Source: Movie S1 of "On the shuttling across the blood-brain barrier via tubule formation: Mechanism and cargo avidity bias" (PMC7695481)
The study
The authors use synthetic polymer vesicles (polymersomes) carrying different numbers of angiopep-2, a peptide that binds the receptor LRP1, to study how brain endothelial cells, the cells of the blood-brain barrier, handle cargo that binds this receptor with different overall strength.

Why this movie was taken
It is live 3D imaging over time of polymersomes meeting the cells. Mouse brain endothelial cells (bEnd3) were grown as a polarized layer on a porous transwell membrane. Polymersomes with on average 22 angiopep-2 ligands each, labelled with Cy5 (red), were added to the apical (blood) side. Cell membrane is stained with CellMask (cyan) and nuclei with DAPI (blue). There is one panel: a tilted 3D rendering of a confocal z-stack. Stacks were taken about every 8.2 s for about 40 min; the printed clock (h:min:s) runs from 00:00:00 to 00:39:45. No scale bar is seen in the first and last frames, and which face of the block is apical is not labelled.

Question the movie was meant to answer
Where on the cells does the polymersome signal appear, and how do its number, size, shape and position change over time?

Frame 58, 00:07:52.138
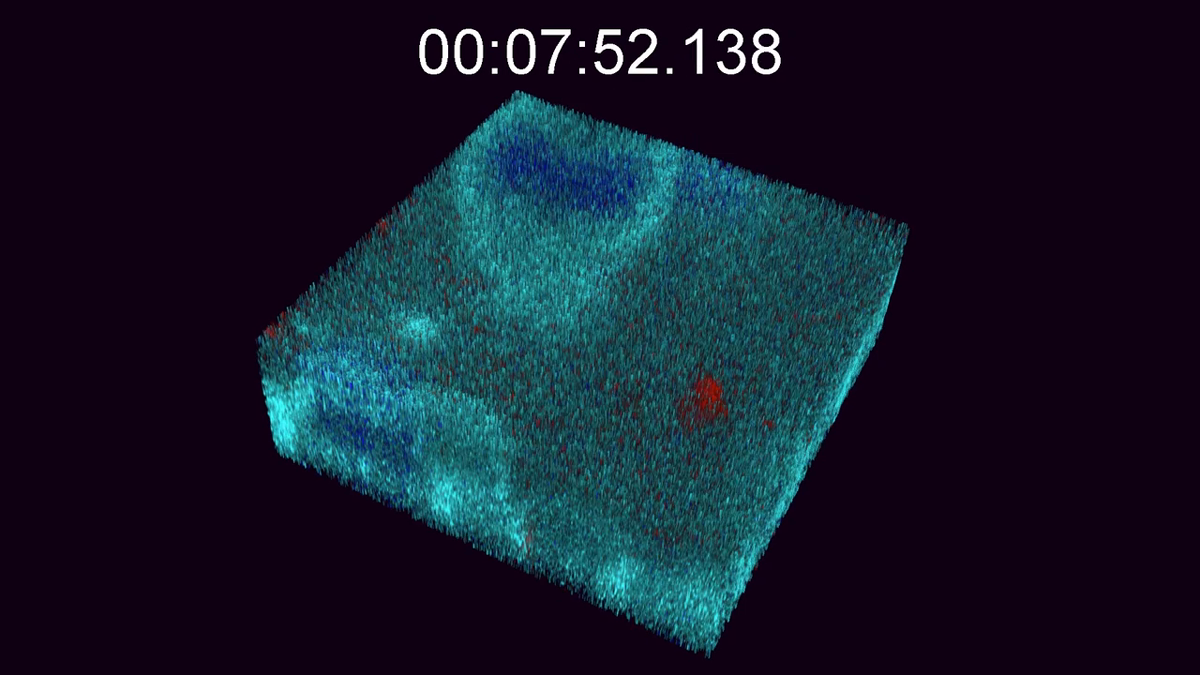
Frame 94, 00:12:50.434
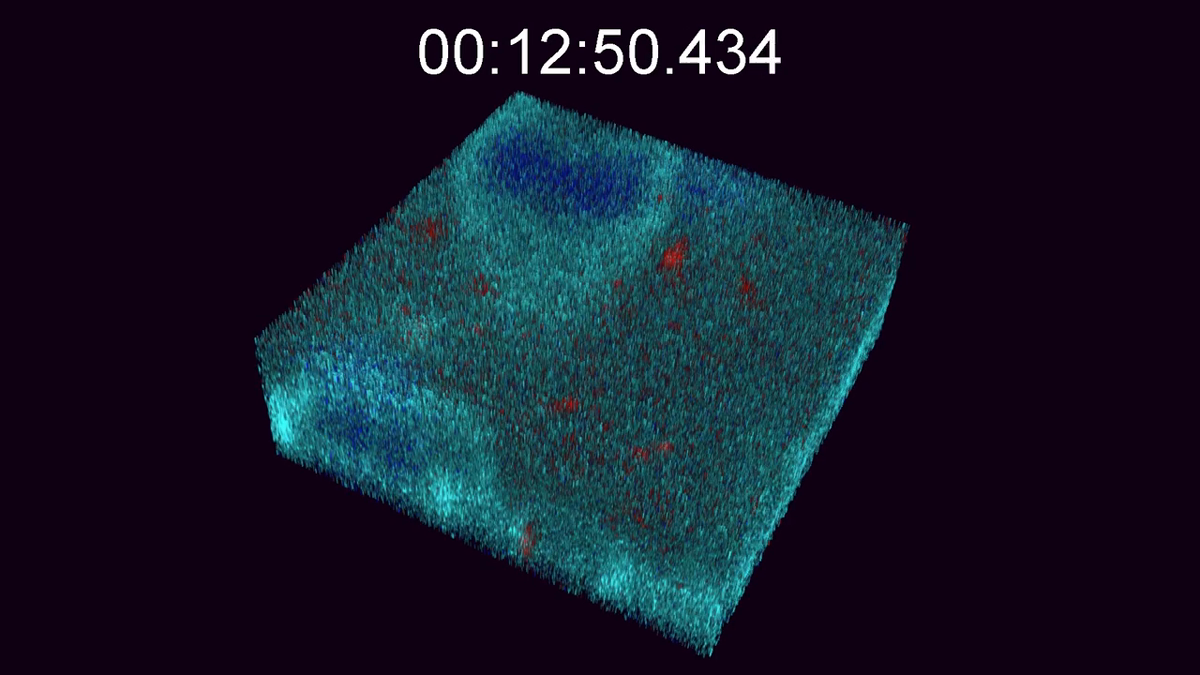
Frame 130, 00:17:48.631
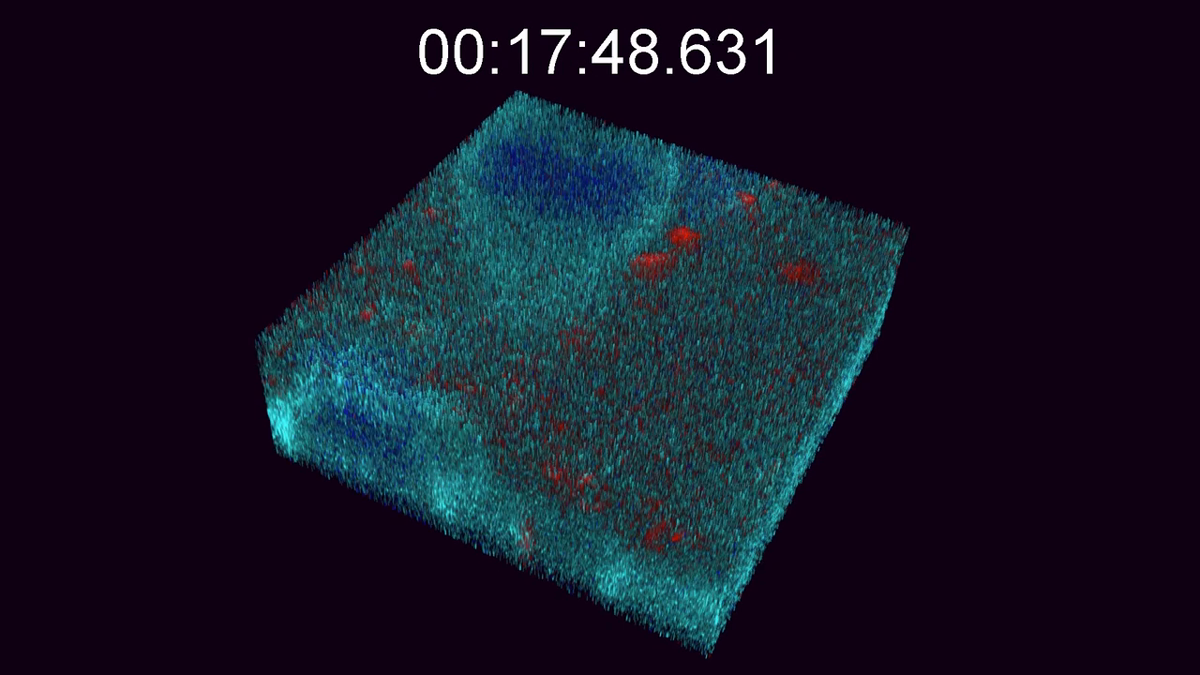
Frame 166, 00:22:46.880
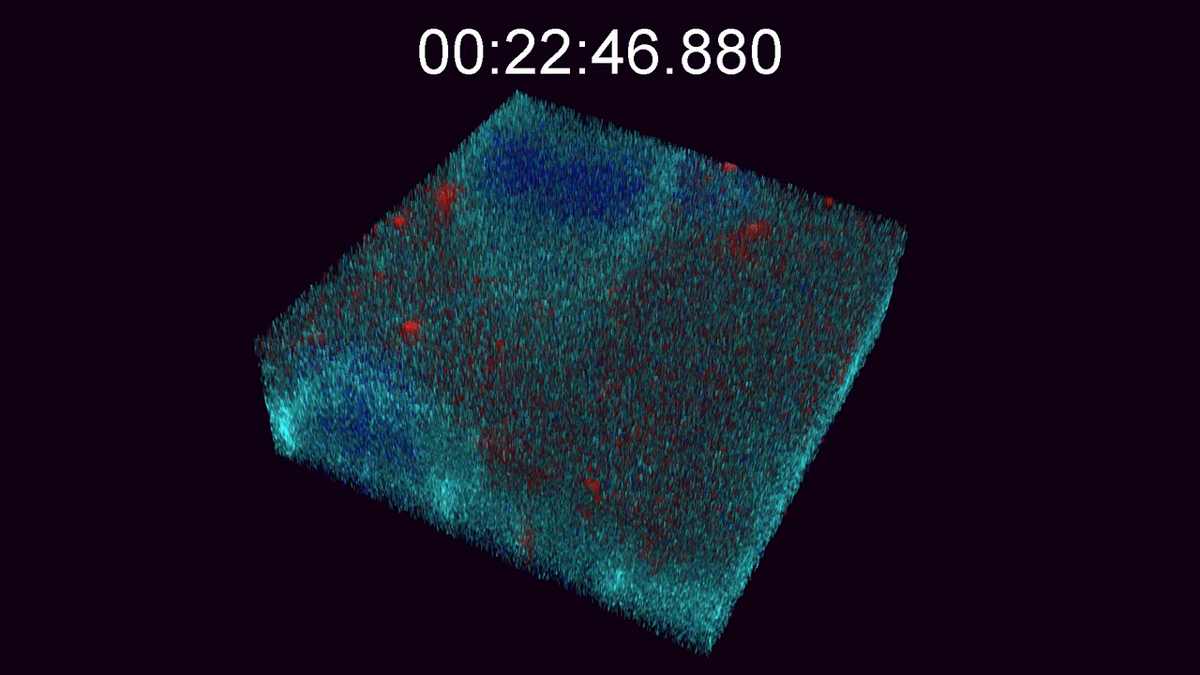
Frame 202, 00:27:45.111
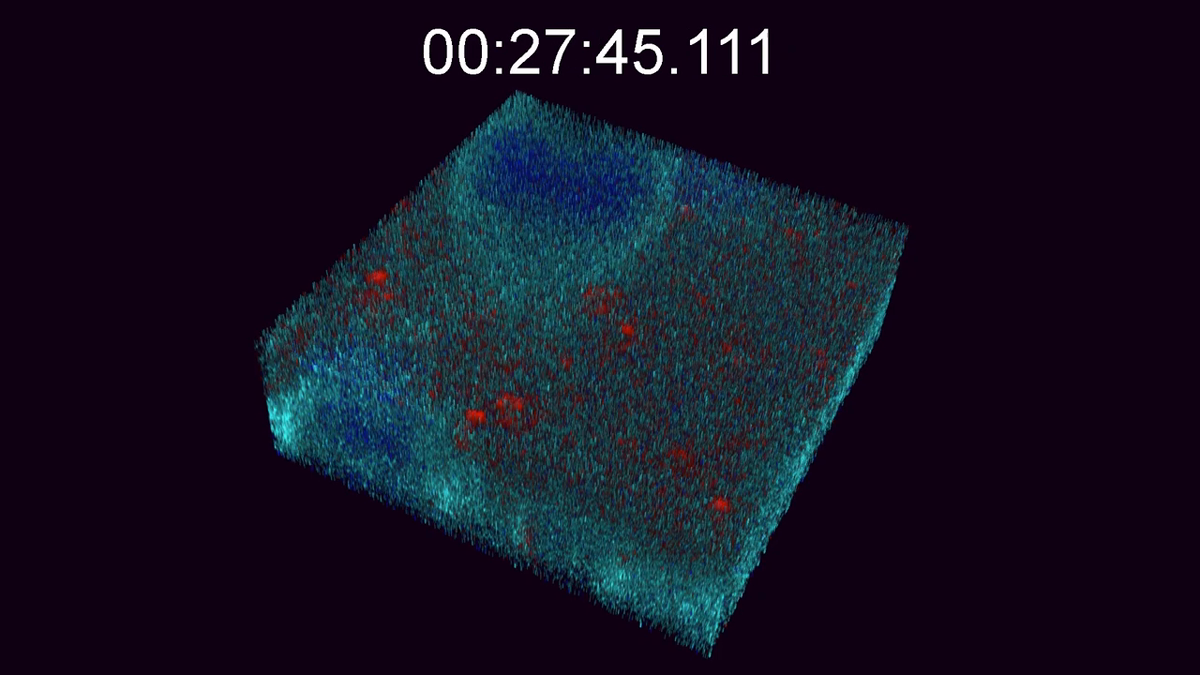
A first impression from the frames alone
One Cy5 streak stays fixed for tens of minutes, then fades in place. Seen: a short streak elongated along the block's depth appears at about 5:30, overlaps CellMask-rich material, keeps its place while nearly all other Cy5 moves, peaks around 18:00-19:30 and then weakens without advancing. Inference: this is the best candidate for cargo bound to, inside or wedged between cells. Its slow growth suggests repeated loading of one site; its decline could be bleaching, release or breakdown. Axial blur can exaggerate its height, so it cannot be read as a channel across the layer.

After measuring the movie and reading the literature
One nanoparticle deposit stays put for 34 minutes
At one place in one movie, a small spot of nanoparticle dye appears at the foot of a brain endothelial cell, brightens in jumps, stays in place for about 34 minutes and loses more than half its brightness without moving or fully disappearing; why it stays or fades is untested.

What cannot be tested comes first. A rendered video gives no orthogonal sections, compartment markers, Cy5 bleaching control or cell-free membrane. Where the deposit sits, why it stays and why it fades are therefore untested. The count is one site in one movie.

That site is real. Most polymersome signal here is restless, but at the foot of the near cell Cy5 appears at frame 42 (5:39) and stays above its earlier background in all 248 later frames. Its centre moves no more than about 1.5 pixels. Two corrections to the first reading: it brightens in steps rather than slowly, and it does not end at frame 240; about 42% of peak amplitude remains at the end. It is exceptional for persistence, not brightness. At low and middle thresholds it outlasts every other site (134 v 35 frames, 53 v 21), but at a high threshold it does not (16 v 19).

I infer a small immobile deposit beside a cell wall that holds still while the neighbouring dome edge retracts, at about 65% for cell association. A clump stuck to the support beside the cell is the main rival, about 22%, and cannot be excluded.

The technical rival was tested. CellMask Deep Red overlaps Cy5 and bleaches strongly, and fixed red streaks in Movie S2 do emerge smoothly with bleaching, so I count no repeats in 2 movies. In Movie S1, six control sites, four of them CellMask-rich, bleached without any comparable red gain; their largest step is 2.6 against 16. Bleaching alone therefore does not make the streak, though local cell movement could still have helped expose it.

Some results go against the first reader's mechanism. No other bright Cy5 object is in the slice near any of the five growth steps, so repeated loading is not seen. A late rise at frame 268 breaks the decline and may be passing cargo. The fall is faster than that of CellMask or DAPI, but Cy5 bleaching is unknown. Elongation along depth is what axial blur would give.

The paper describes this movie as 250 brief events averaging about 110 s and mentions no lasting deposit, yet Fig. 5B carries an unlabelled mark where the streak should be. Figs. 4 and 6 and Figs. S6, S7 and S9 add no time course for it. Delayed or retained cargo in brain endothelial cells is ordinary. What is new is only the continuous 34-minute occupancy of one spot: a lead, not a mechanism.

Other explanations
1. Inert aggregate stuck to the support or debris beside the cell, ~22%. For: immobile, compact, near the block's lower edge. Against: several up-steps; lies beside the cell wall. Untestable here (no cell-free control).
2. Unmasking or dye cross-talk as CellMask bleaches or the cell retracts, ~8%. For: Methods name CellMask Deep Red, which overlaps Cy5 (established knowledge); off-streak red follows green, r=0.99; small creep before frame 42; dome edge retracts during the rise; red and green steps anticorrelate; S2 lookalikes. Against: tested directly, 4 of 4 other CellMask-rich sites bleach by about a third to two thirds, yet their red excess stays within about ±4 for all full windows (foot wall 7 only in the final single frame) versus 52 at the streak; later red falls while CellMask still bleaches.
3. Channel or tubule across the layer, <5%. Elongation (FWHM ratio ~2-2.6) is expected of axial blur; thresholded height/width 1.75 v median 1.0 for mobile objects is for, but mobile objects move during a stack and are not a fair reference. It never advances.
4. Rendering, splice or hot-pixel artefact, <3%. Against: onset, steps and decline; the disturbance at frames 217-225 leaves it near its level.

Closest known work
Nearest, opened: PMC7695481 (source), same movie: fast events, recurrent spots, and probably this mark in Fig. 5B. Left as new: only that this one spot is continuously occupied for ~34 min.
PMC6177192 (opened, passages): angiopep-2 liposomes bind and are internalised by bEnd.3; same ligand and cells, no single-deposit time course in the passages read.
PMC12781939 (opened, passages): fixed cells at 5 min-1 h; anti-transferrin-receptor antibody enters late endosomes/lysosomes before rerouting. Same idea of delay in cells, different cargo, not live.
Search abstracts only, not opened: PMC8882007, PMC6542060, PMC6175443, PMC7904563; related routes, no fixed nanoparticle deposit over tens of minutes in the abstracts.

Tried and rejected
Red-excess script out of memory; S2 persistence scripts failed or partial. Windowed centroid suggested an early drift, caused by background; removed by Gaussian fit. S2 streaks as repeats: rejected, smooth rise with bleaching. Channel reading: rejected (axial blur). Steps caused by visible arriving clusters: tested, 0 of 5 growth steps. Unmasking: tested at 6 control sites, not reproduced. Mobile cloud leaking in: level correlation with open-area red is negative, frame-to-frame ~0, though the late rise at 268 may be such a passer-by. Micrometre sizes not given (no scale bar; Fig. 5B ticks illegible).

